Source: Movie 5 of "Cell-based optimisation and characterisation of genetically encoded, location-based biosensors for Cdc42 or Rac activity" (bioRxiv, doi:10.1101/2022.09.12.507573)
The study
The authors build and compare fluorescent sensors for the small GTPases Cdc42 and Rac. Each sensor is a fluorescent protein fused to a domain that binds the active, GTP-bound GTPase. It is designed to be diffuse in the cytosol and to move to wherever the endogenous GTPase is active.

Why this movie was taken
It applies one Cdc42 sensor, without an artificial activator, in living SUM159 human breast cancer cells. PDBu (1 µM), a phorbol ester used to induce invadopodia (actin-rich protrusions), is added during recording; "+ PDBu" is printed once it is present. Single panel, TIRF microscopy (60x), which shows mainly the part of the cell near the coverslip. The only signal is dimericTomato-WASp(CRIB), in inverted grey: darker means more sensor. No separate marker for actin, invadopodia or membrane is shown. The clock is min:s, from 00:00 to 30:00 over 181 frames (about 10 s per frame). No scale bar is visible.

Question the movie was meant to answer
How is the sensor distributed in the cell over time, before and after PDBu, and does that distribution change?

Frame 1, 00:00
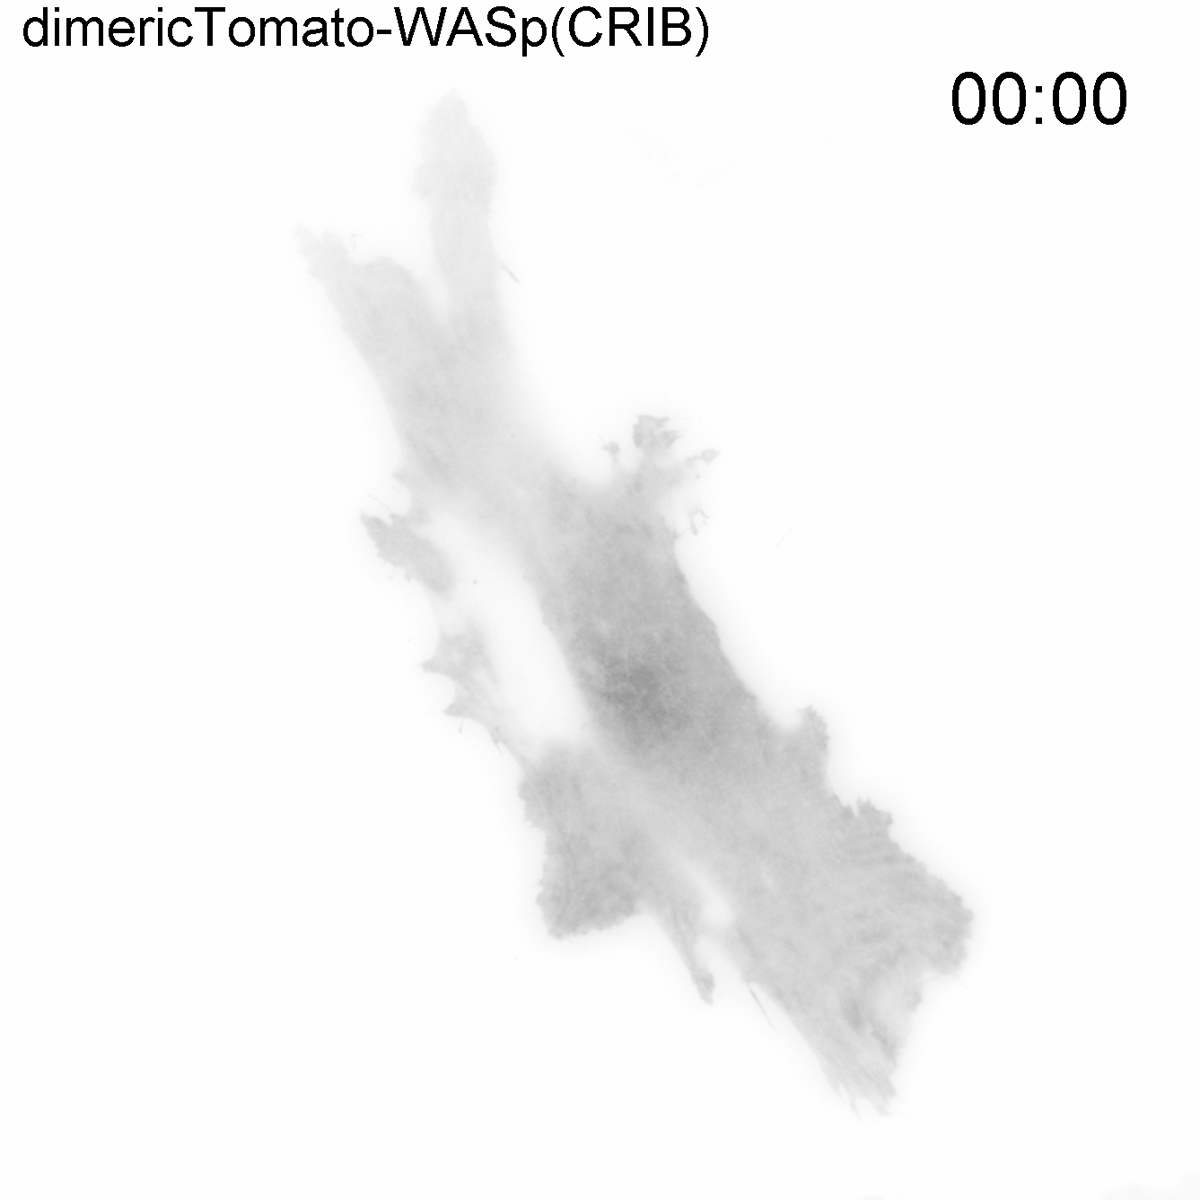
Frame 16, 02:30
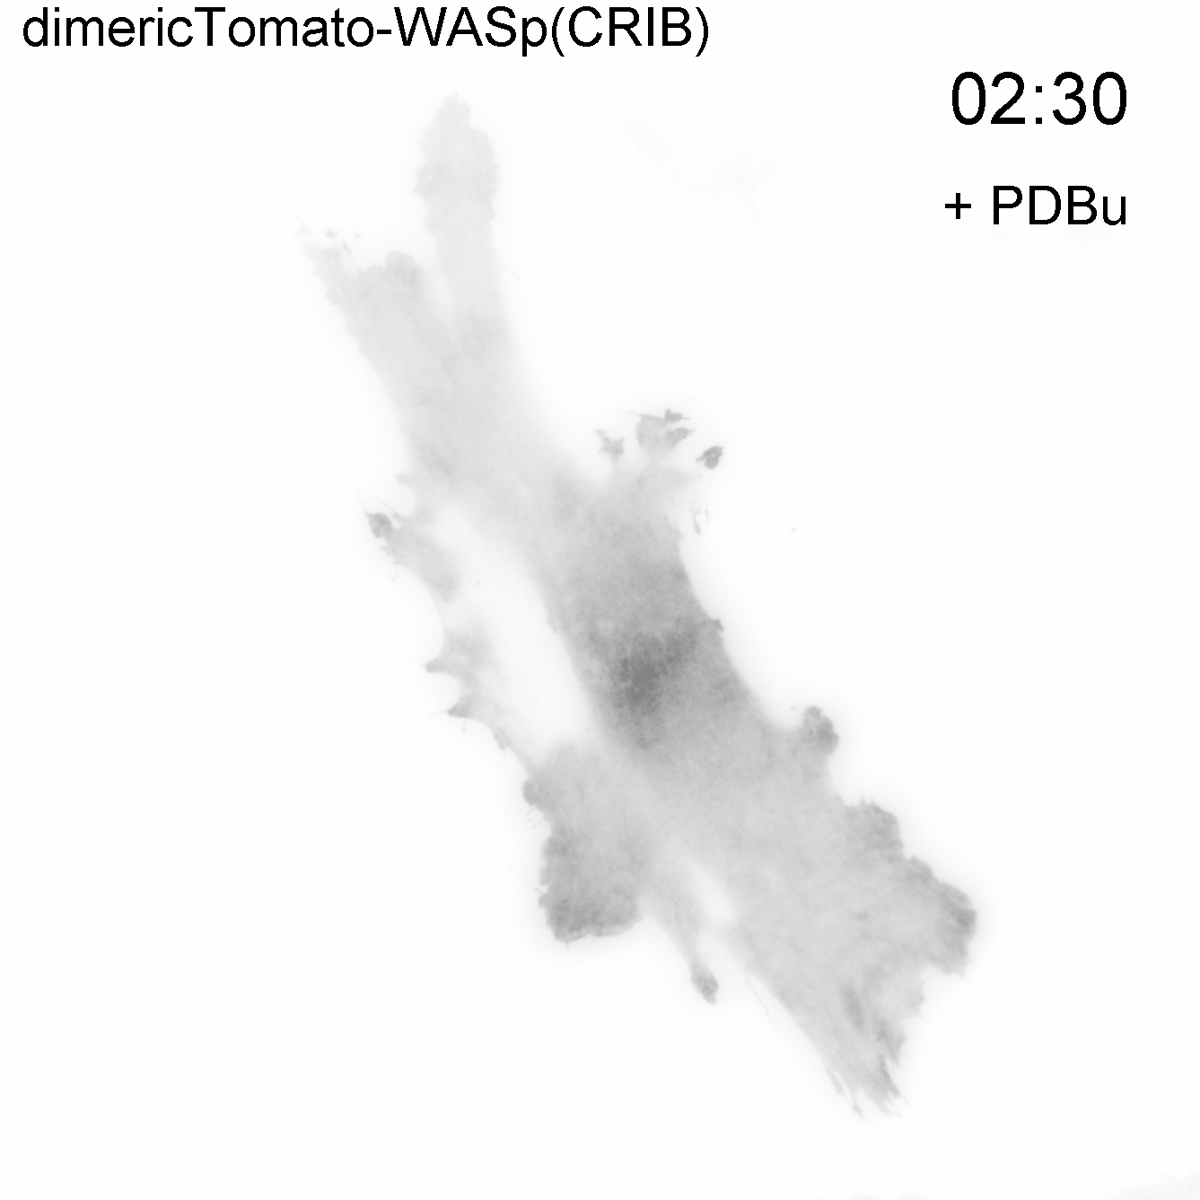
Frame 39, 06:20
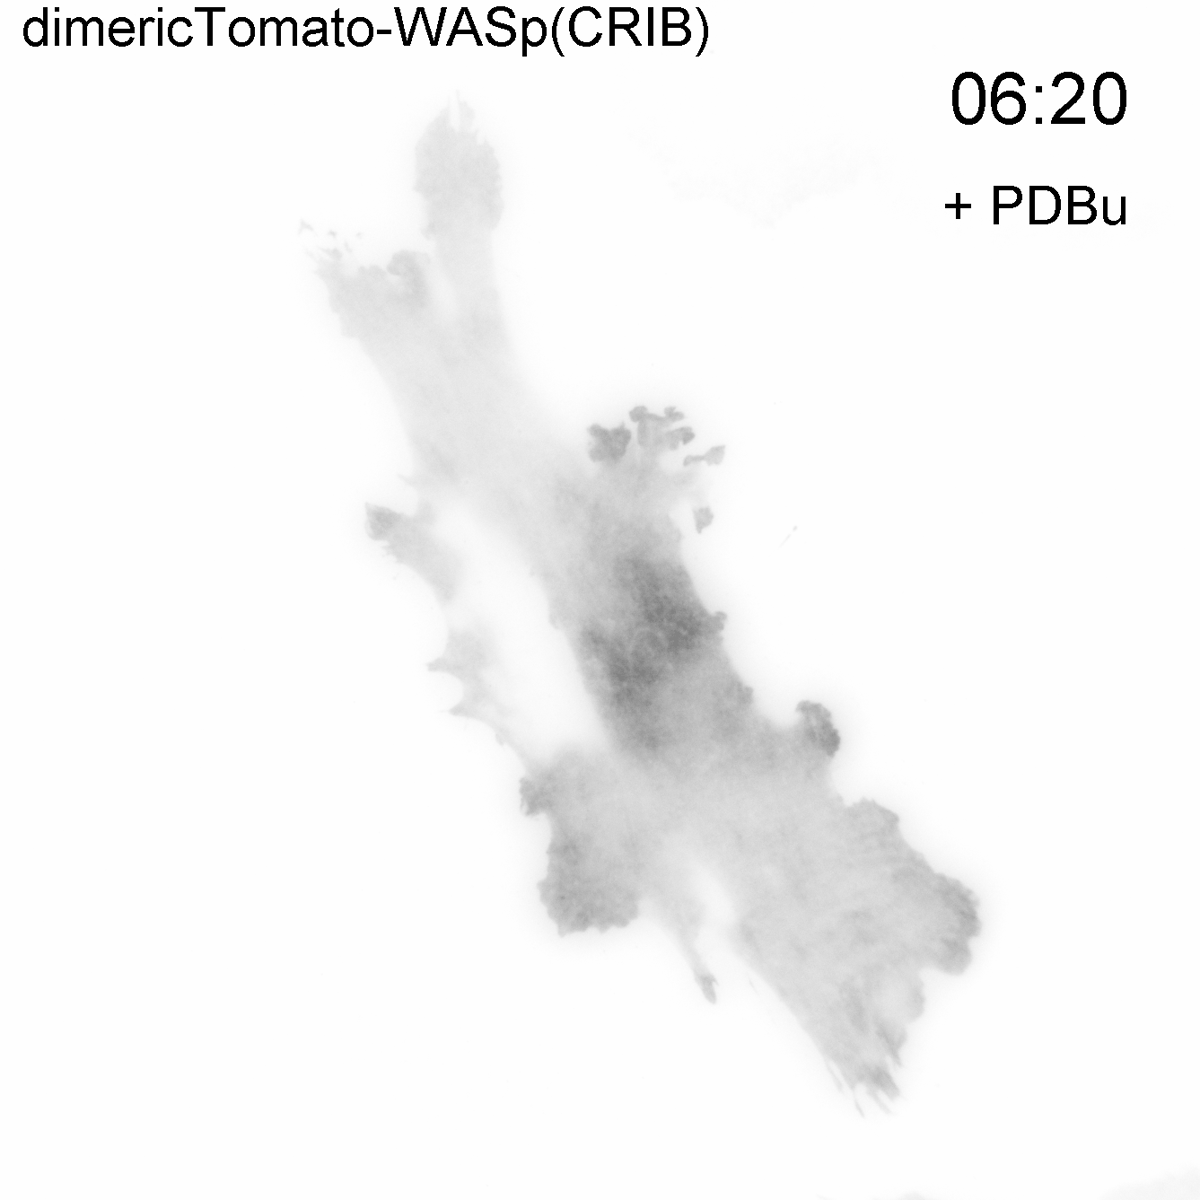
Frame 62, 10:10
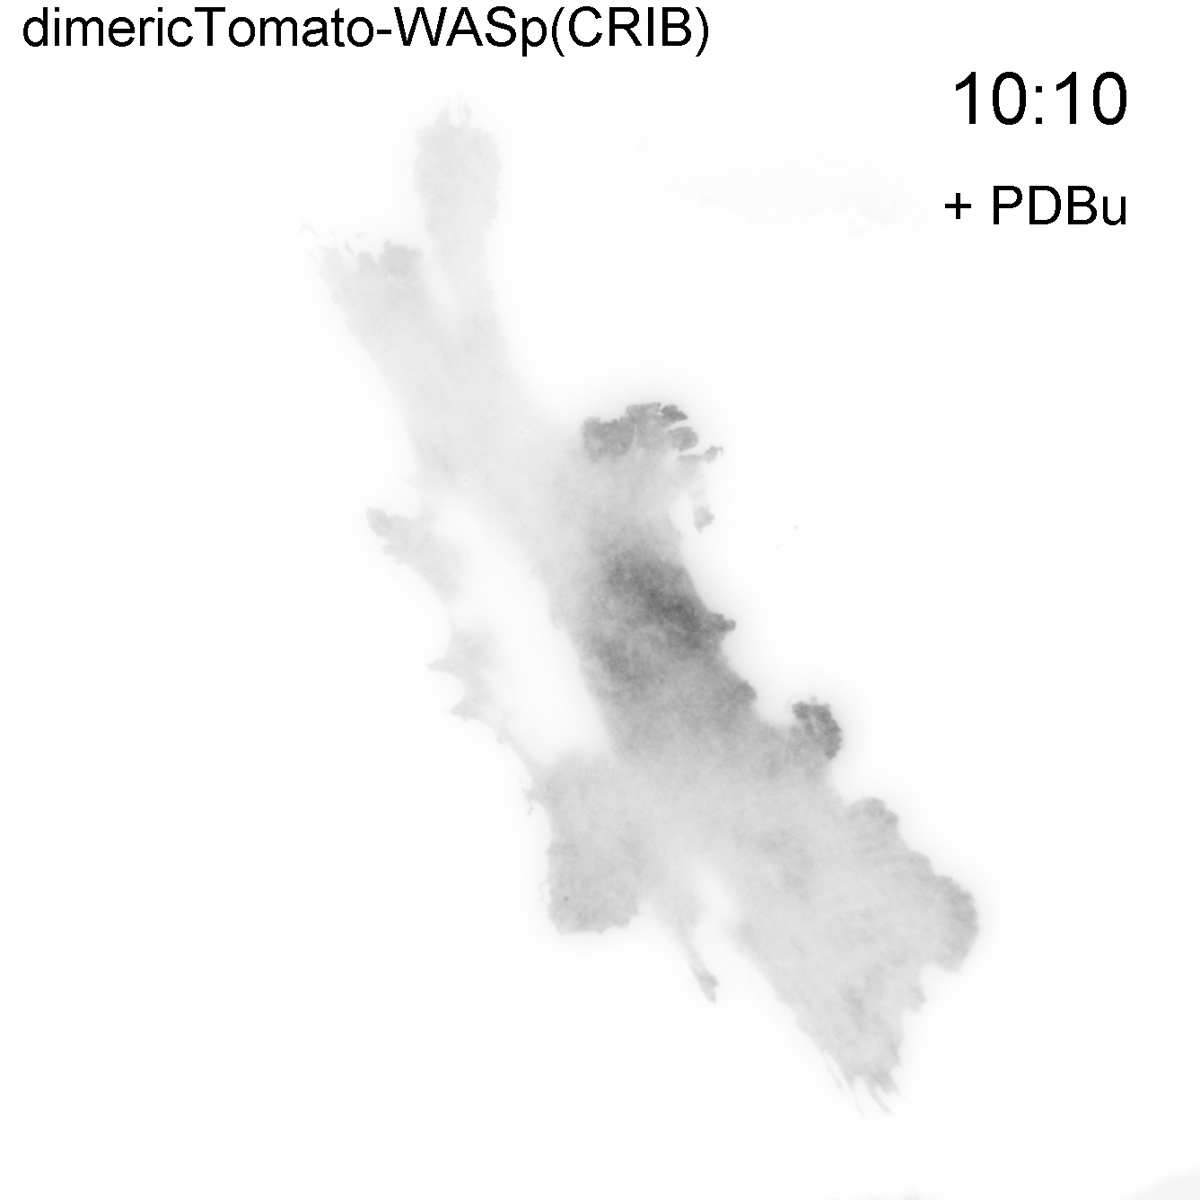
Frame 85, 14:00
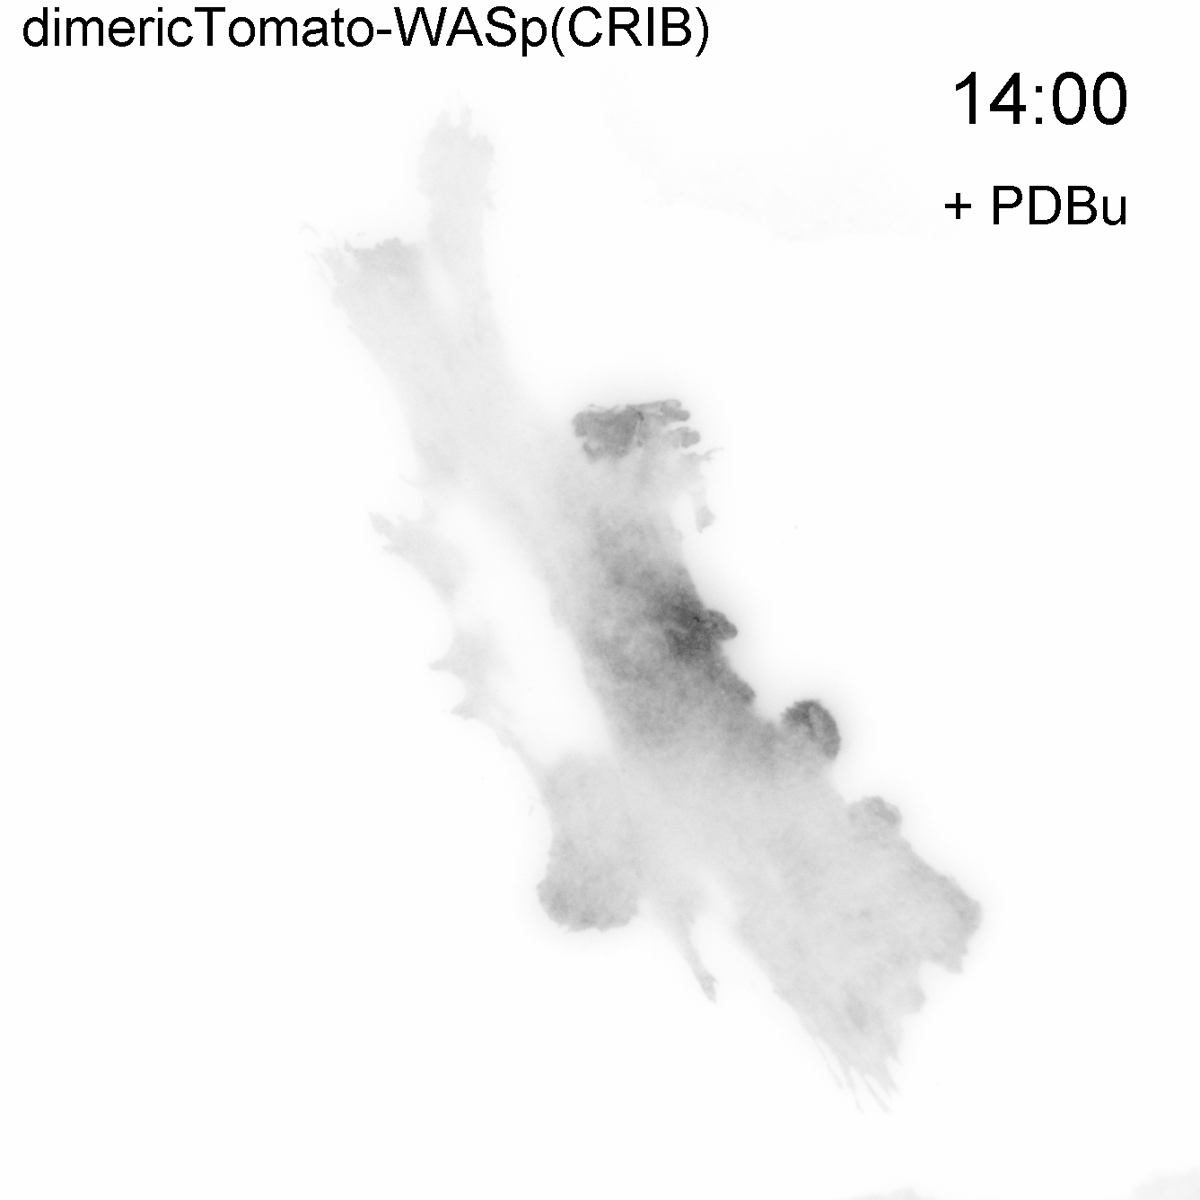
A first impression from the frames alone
An early ventral band under the body shifts to the margin and ends at the site that later dominates. Frames: around frames 16 to 26 the densest sensor forms an oblique band under the body with a fairly sharp lower border, one end reaching the small flank bump. By frames 42 to 47 the density has moved toward that bump, and by frame 73 the inner end has faded and a compact focus lies beside the bump. Inference: the margin site may inherit its position from an internal ventral domain through lateral movement of the active zone, trafficking, or a nearby nucleus or Golgi edge, rather than arising independently at the edge. Shifting organelles or coverslip contact could look similar.

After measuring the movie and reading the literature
Active-Cdc42 signal switches sites rather than sliding outward
In one cancer cell, after the drug PDBu, a Cdc42 sensor brightens at two places, one under the body and one beside the edge about 9 µm away, and the brightest point jumps from the first to the second with no patch seen travelling between them.

Two limits come first. The idea that the edge site inherits its position from an internal domain needs other cells and markers: the sequence is seen in 1 of 3 sensor cells, early signal does not predict the final site better than in the control, and no actin, membrane, organelle or contact marker was recorded.

In this SUM159 cell the Cdc42 sensor is densest under the body even before PDBu. It then sharpens into an oblique band running to a small flank bump, and by frame 73 a compact focus sits beside the bump. The first reader saw this correctly, but it is not seen to travel. The brightest point stays on the inner zone until frame 42 and jumps about 32 half-size pixels (roughly 7 µm) at frame 43; in 0 of 64 frames is it in between. The outer peak exists from frame 21, while the inner one is still bright. The two stay separate on 5 of 5 axes tried, and all positions brighten at frames 12-15.

Some measurements cut the other way. The band is continuous early, three of six side tracks have intermediate peaks, and the outer peak creeps outward 2-3 µm, more than the edge advances. The inner zone does dim in grey levels late (117 to 72), but distal signal dims too; relative to it the inner zone never drops below its start, while the outer zone goes from 1.5 to 7.8.

Other cells differ. In Movie 6 left a central patch stays and wins, while a second patch truly shifts to the margin and weakens. In Movie 6 right a protrusion present from frame 1 wins. In the untagged control, the edge near new blobs also gains signal, 156 to 234, so part of any marginal gain is probably volume or contact.

The best reading, for this cell, is two neighbouring zones responding together, the marginal one out-growing the other. Cause is untested; invadopodial identity and Cdc42 activity are taken from the paper's design.

Fig. 7C and Fig. S5F picture this, but the text says only that accumulation is spatially restricted. The nearest opened paper shows ventral rosettes in breast cancer cells that spread as waves and merge with the edge; rosette turnover near the periphery and competition between Cdc42 sites in yeast are also known. The closest companion paper could not be read. What is left is a modest correction: site switching rather than sliding, in one cell.

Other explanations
1) Lateral travel of an active zone from body to margin. FOR: continuous band early; outward creep of the outer peak; a different patch does shift in 1 of 2 Movie 6 cells. AGAINST: the brightest point jumps, the inner peak never moves outward, simultaneous onset. ~10%.
2) The inner band is thicker cytoplasm or close contact (nucleus/organelle edge) and only the marginal focus is Cdc42. FOR: already darkest before PDBu; pale round exclusions; stable dark interior in the control. AGAINST: rises ~1.4x over distal signal, while the control interior falls slightly relative to its cell (186->208 against median 137->148 is 1.12 against 1.08, essentially unchanged). ~15% as whole explanation; likely part of it.
3) Two zones competing for a limited sensor or activator pool. FOR: distal signal falls 43->27 as the outer zone climbs. AGAINST: inner/distal does not fall below baseline. Untested; compatible with the best explanation, not an alternative to it.
4) Drift, focus or display scaling: drift too small, no cell saturation in the window. <5%.

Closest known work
Nearest opened on the biology: PMC4370635 (passages): in MDA-MB-231 breast cancer cells, ventral cortactin/ARF6 rosettes expand as waves, disassemble in minutes and often merge with the edge when near it. Same: ventral sites that turn over and relate to the edge. Different: ARF6 mutant or EGF, actin/ARF6 markers, real wave propagation.
PMC10234108 (passages): journal version of the source; same movies, switching not described in the passages read.
PMC5765046 (passages): podosome rosettes arise de novo or by fission, mostly within 5 µm of the periphery, and many disassemble; Src-transformed fibroblasts.
PMC8756770 (passages): Cdc42 FRET sensor active at invadopodia in ovarian cancer cells; no site switching in the passages read.
PMC8116050 (passages): Cdc42-system polarity sites compete or coexist in yeast. PMC5916526: abstract only.
PMC9794838 (ARHGAP17 and Cdc42 at invadopodia): tried, not available, unread; the likeliest place for prior description.
Left as new: only the description, in 1 cell, that PDBu-induced Cdc42-sensor signal switches between two adjacent ventral sites rather than sliding.

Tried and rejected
Travelling zone in Movie 5: kymograph, rotated axes, parallel tracks, onset times, axis-free peak tracking; not supported. Positive control: the same kymograph detects a real shift in Movie 6 left. The variance test is weak: two fixed profiles explain 97.5% even there, so I rely on peak positions. Periodic pulses: ~6% fluctuations inside against 2% distally, autocorrelation peak <=0.23; rejected. Inner leading outer: best correlation 0.31 at lag -2 frames, i.e. outer slightly earlier if anything; weak. Early map predicts final map: no. Whole-cell map numbers for Movie 6 right are rough because of its mask. The protrusion there was measured separately in a check.

